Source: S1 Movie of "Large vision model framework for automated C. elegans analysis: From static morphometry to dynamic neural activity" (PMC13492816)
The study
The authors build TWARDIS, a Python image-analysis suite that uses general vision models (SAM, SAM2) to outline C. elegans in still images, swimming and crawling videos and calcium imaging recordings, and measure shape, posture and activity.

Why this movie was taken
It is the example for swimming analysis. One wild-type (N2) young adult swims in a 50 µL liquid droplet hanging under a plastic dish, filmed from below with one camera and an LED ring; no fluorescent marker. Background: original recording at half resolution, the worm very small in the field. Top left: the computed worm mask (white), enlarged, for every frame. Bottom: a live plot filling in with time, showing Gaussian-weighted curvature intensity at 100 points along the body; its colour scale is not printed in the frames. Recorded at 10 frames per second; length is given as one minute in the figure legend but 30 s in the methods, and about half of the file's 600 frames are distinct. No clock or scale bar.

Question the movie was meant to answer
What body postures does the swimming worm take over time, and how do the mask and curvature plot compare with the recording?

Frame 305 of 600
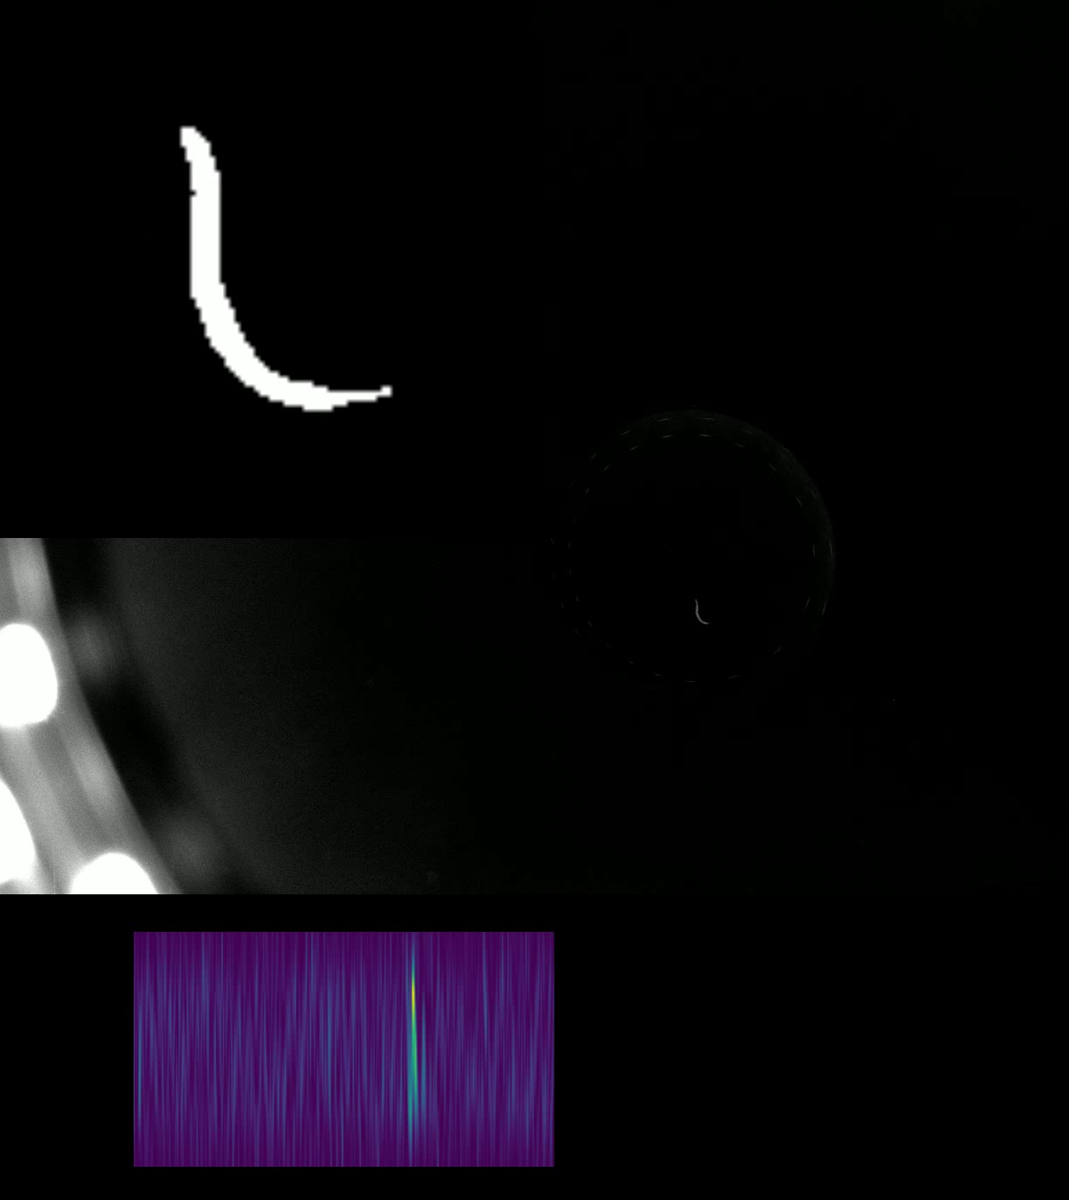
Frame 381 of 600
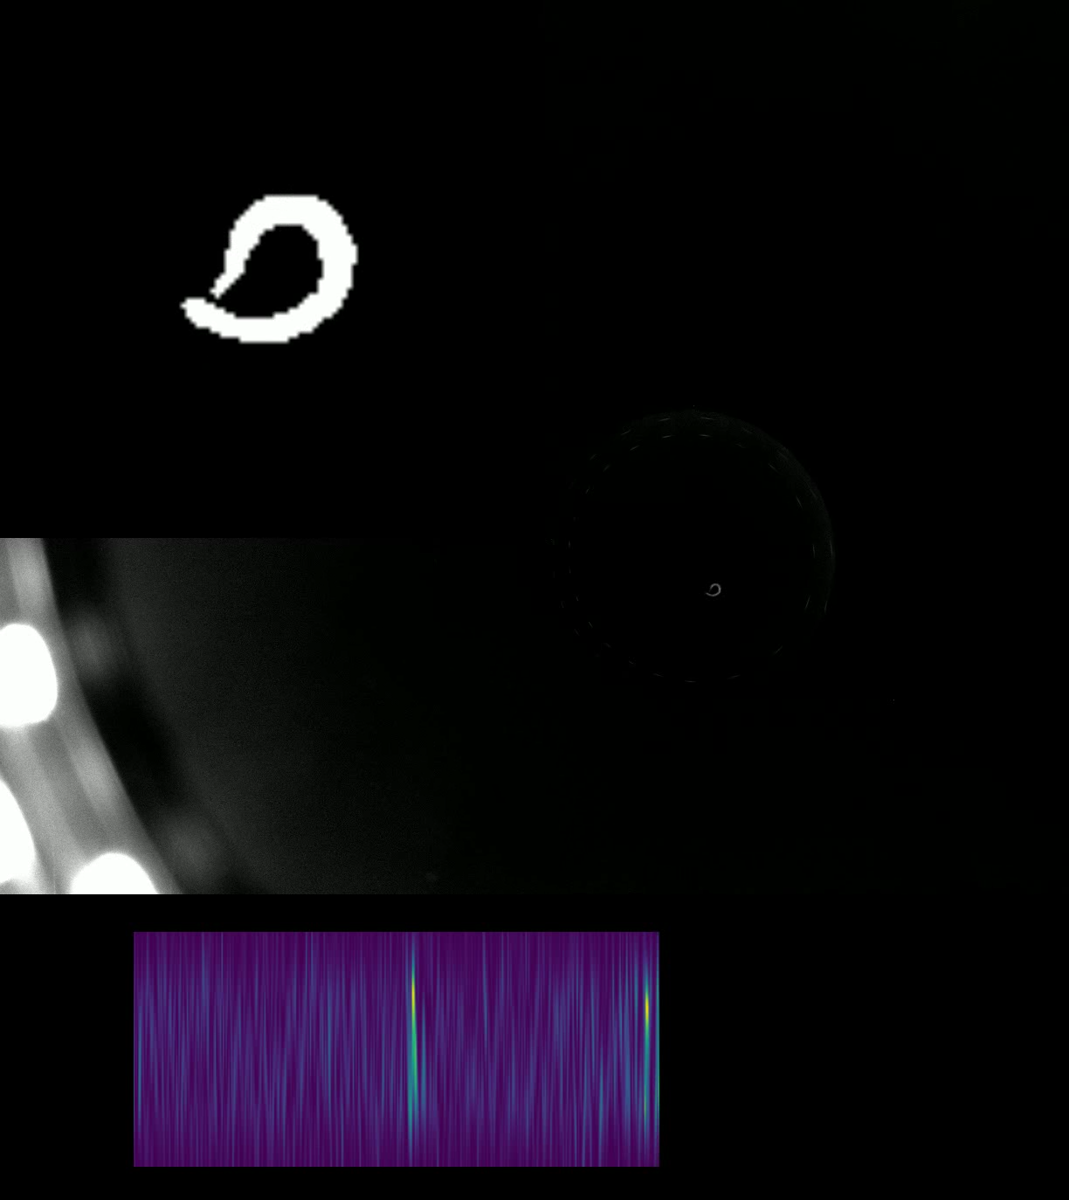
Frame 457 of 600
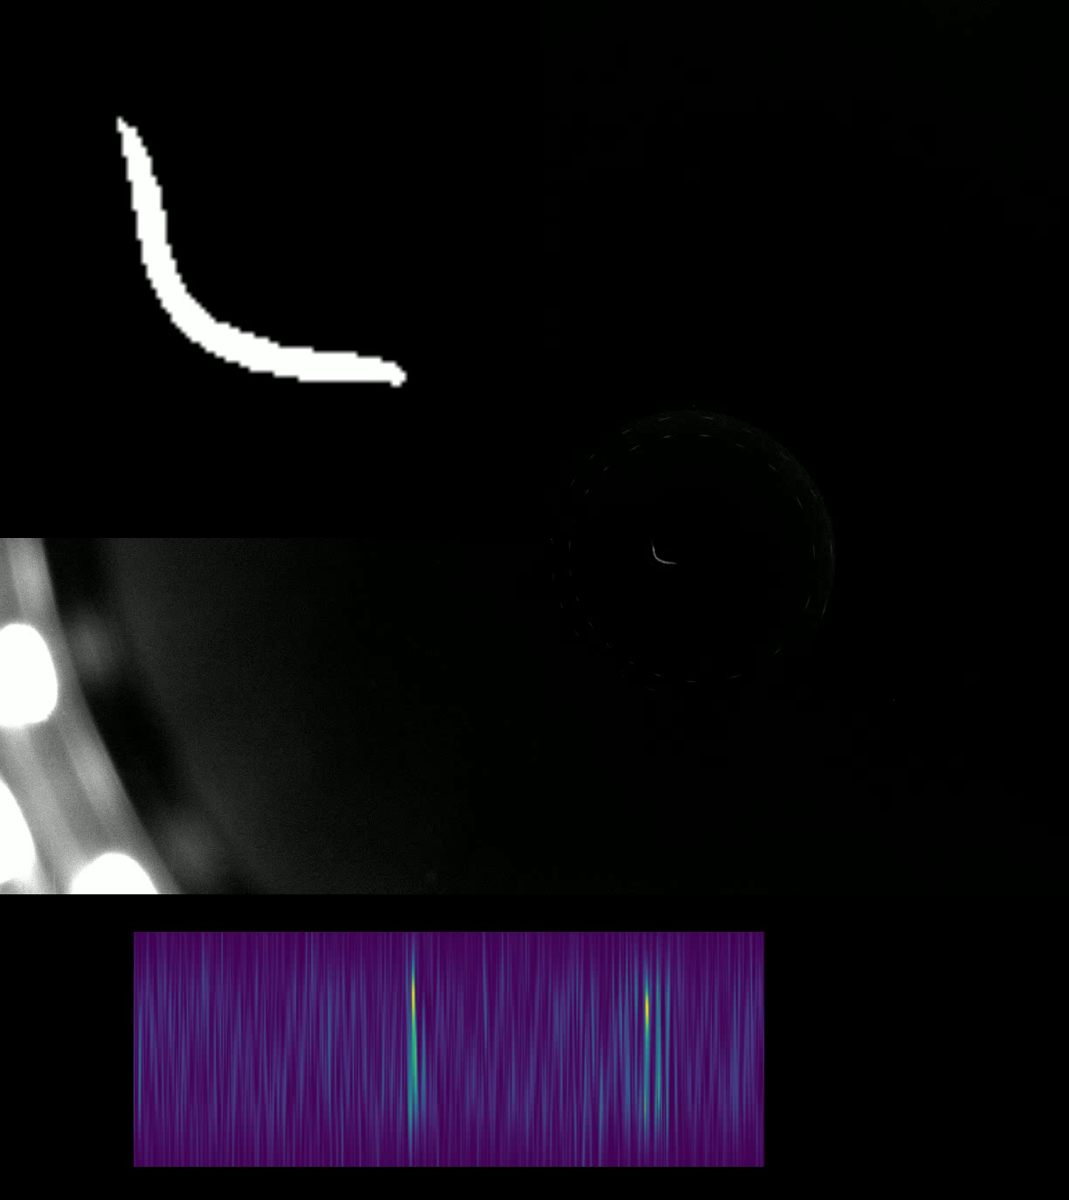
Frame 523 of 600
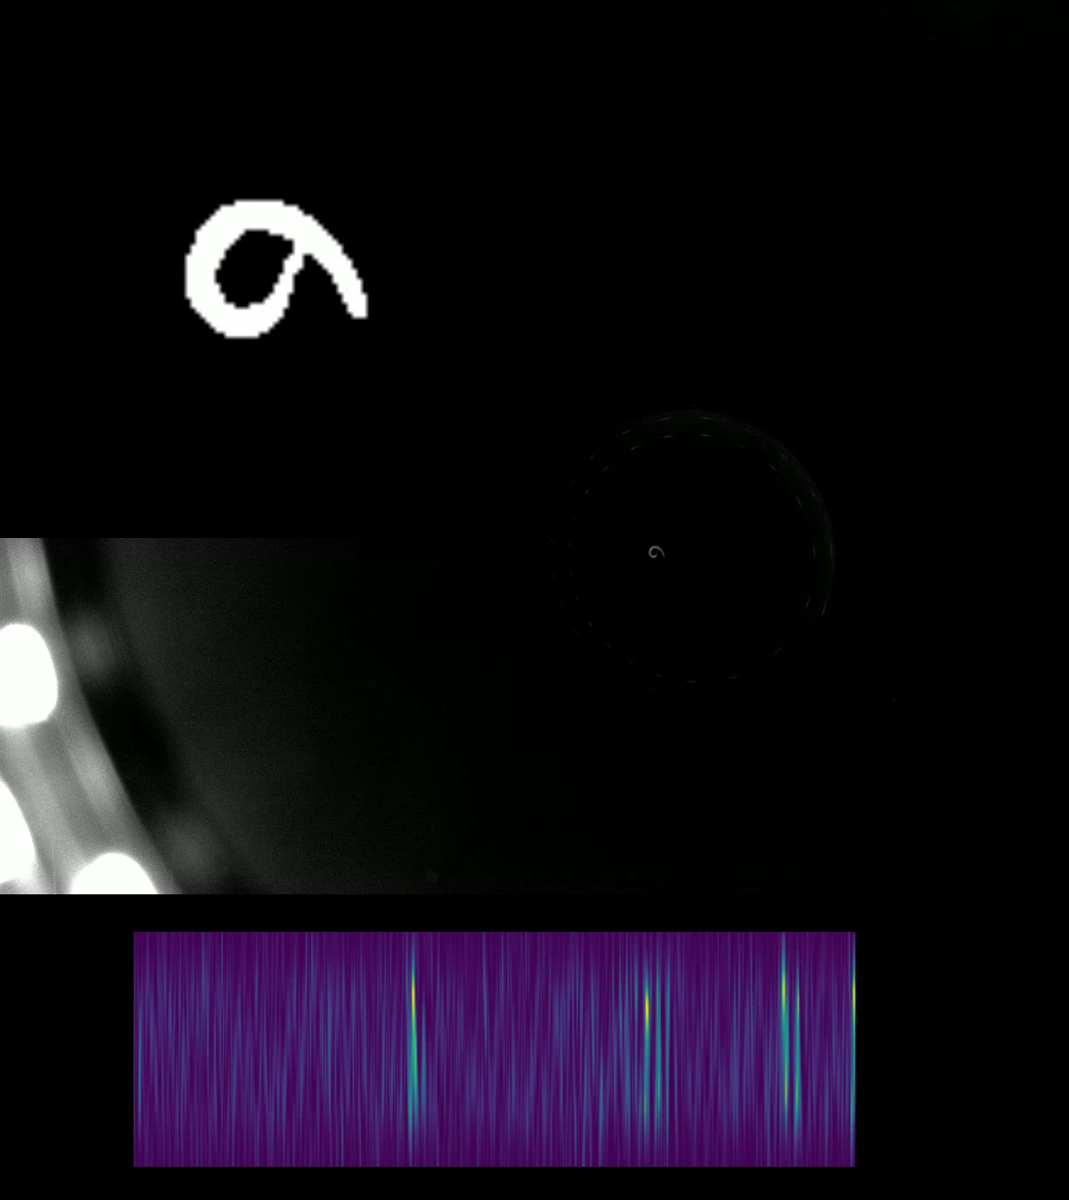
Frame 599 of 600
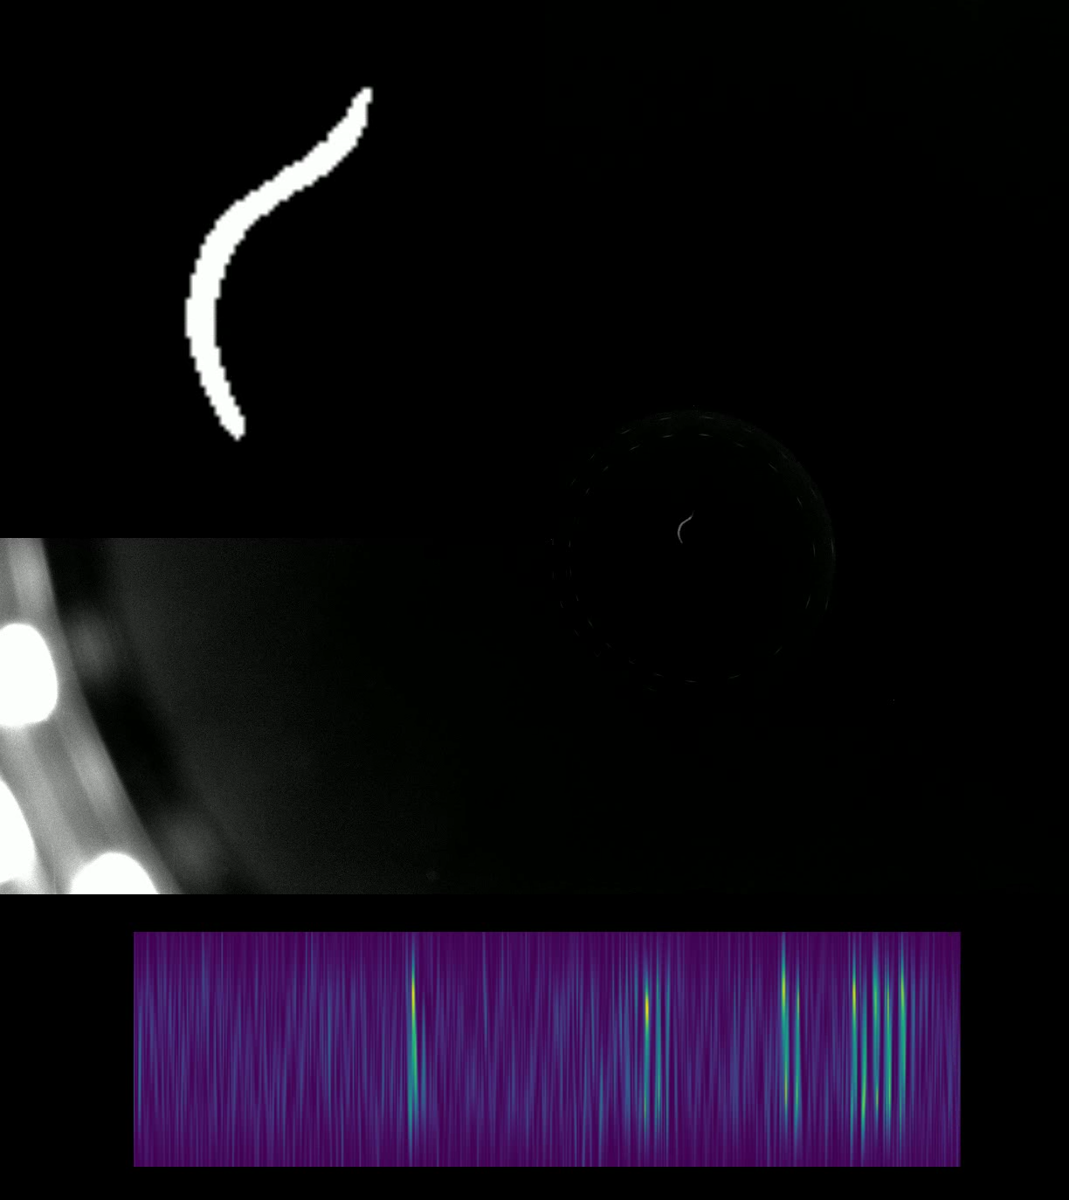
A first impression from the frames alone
Deep bends recur at about half the swim frequency and always on one side. Seen: in the second, third and fourth bouts, strong curvature bands repeat every 0.6-1.1 s (earlier measurement), about two ordinary cycles of 0.43 s. Between them the worm opens and bends weakly the other way (frame 376). Loops and tight curls at 381, 523, 530 and 547 all have the same handedness, traced from the free end to the curled-in narrow end. Opposite-side bends can be fairly deep (U at 188, J at 462), but in the frames shown they never close. Known: deep crawling turns have been described as a curvature pulse added to a continuing body wave. Inference: this resembles a slowed or period-doubled, side-biased form of the swim rhythm rather than one held omega turn. A large bend may simply take longer to complete, giving the doubled period without any change in the oscillator.

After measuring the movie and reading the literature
Deep swimming bends: one-sided, with gradually lengthened strokes
In one swimming worm, all 17 of its deepest bends went to the same side of the body, and the deeper the bend the longer the stroke lasted, with no sign of a clean switch to half speed.

A worm in water normally bends to each side about twice a second. This one interrupts that rhythm four times with bouts of deep bends, often closing into a loop. Are these a half-speed version of the swim rhythm, always to one side? No second swimmer, ventral marker or faster film exists here, so cause and generality cannot be tested.

The record itself is sound. All 600 frames differ and the mask matches the raw worm frame for frame. I traced the midline with one fixed end, taken as the head because bend waves start there; forward drift did not confirm this in frames 101-200.

The one-sidedness holds: 17 of 17 bends above 180 degrees go the same way, while the opposite maximum is 176. Between bouts bending is nearly balanced. In 4 of 4 bouts the worm ends turned toward the curl, by 42 to 260 degrees, against at most 26 in 11 shorter control windows. They act as turns.

The timing is as described: deep bends recur every 0.66-1.0 s against a stroke of about 0.45 s. "Half frequency" is an average, though. Stroke period is flat below about 150 degrees, then climbs through intermediate values, with medians of 4.9, 5.75, 7.6 and 9.5 frames. A continuous rise fits better than a jump to double by 42 AIC units, and 11 deep strokes last 1.6 to 2.6 ordinary ones. Against this, cycles within four bouts are not independent, the mean ratio is 2.08, three ratios sit on 2, the head briefly relaxes inside three deep bends, and two isolated bends over 200 degrees were hardly prolonged. Doubling is therefore disfavoured, not excluded.

The deep half-stroke grows from 2 to 8 frames while the opposite half stays near 2, though a simple one-sided offset would skew that split too. Maximum bending rate does not rise in the deepest bends. During bouts the body bends more nearly all at once. A plausible but untested cause is that bending to one side runs on longer before it is switched off, as in a published proprioceptive-threshold model. Drag or head contact may add to it.

The source paper plots curvature intensity and names 6- and O-shapes, without side or timing in the passages read; its Fig 2 could not be opened. Swimming curls are known, as are ventrally biased crawling coils, in which bigger turns take longer. What remains is a description of one animal: repeated same-side curls within swimming, with graded stroke length.

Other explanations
1. True period doubling. For: mean ratio 2.08; three of 11 ratios within 0.05 of 2; head curvature dips briefly inside three deep bends (frames 200, 356, 386), which could be a suppressed half-cycle or noise at this resolution. Against: continuous scaling and intermediate periods. About 12%; less excluded for the closed loops alone.
2. Uniformly slowed oscillator. Against: the opposite half-stroke does not lengthen (baseline caveat). About 5%.
3. A curvature pulse added to a continuing body wave, as in crawling coils. For: one-sided, head-first; an added offset explains unequal half-strokes without any clock change. Against the purely additive form: the whole period lengthens. A pulse that also delays the wave overlaps with the best explanation. About 25%.
In bouts the body also bends more nearly all at once: front-rear correlation at lag 0 rises to about 0.6, from near 0 in early swimming. This goes against a simple unchanged travelling wave.
4. Mechanical delay by head-body contact or drag. For: the longest cycles are loops. Against as whole cause: bends without a mask loop at 358, 381 and 387 (229-278 degrees) last 6.8-8.1 frames, though contact at 381 is close. May contribute.
5. Segmentation or playback artefact: below 3%.
6. Rolling: a half-roll would flip the apparent side and none is seen; an even number between bouts is not excluded.

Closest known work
Nearest: PMC5030097 (opened by passages), crawling worms. Coils are a body wave plus a head-curvature pulse, ventrally biased; omega and delta turns differ in amplitude and in time to complete. Same: one-sided, head-first, deeper takes longer. Left as new: swimming, repeated same-side strokes, and graded period against ordinary strokes, in one worm.
PMC4102393 (opened by passages), CeleST: swimming worms curl into O and 6 shapes; asymmetry and wave rate scored. No depth-period relation or signed recurrence in the passages read.
PMC8560089 (opened by passages): relaxation oscillator with curvature-based proprioceptive thresholds; symmetric, forward undulation in viscous liquid, no coils in the passages read.
PMC11057871 (opened by passages): mechanical model; swim period 0.4 s; omega and delta turns replayed from crawling videos.
PMC9798981 (opened by passages): worms swim with omega turns; no timing of repeated turns seen.
10 searches found no paper measuring this relation; the search covers only titles and abstracts of open papers.

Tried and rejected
Period doubling fitted as a step lost to a continuous hinge. Integer locking tested and not found, with only 11 cycles. Uniform slowing tested by splitting half-cycles, with a baseline caveat. Repeated frames and mask-raw offset excluded. Side bias outside bouts is slight. Displacement as a head check was inconsistent: the centroid moves against the narrow end in frames 101-200, so head identity rests on wave direction, and the narrow end could anatomically be the tail. If so, swimming would be backward; the same-side count would not change. The automatic loop search in S2 failed on a library error, so S2 was judged by eye. Not run: resampling by bout, and a baseline-free split of half-strokes.

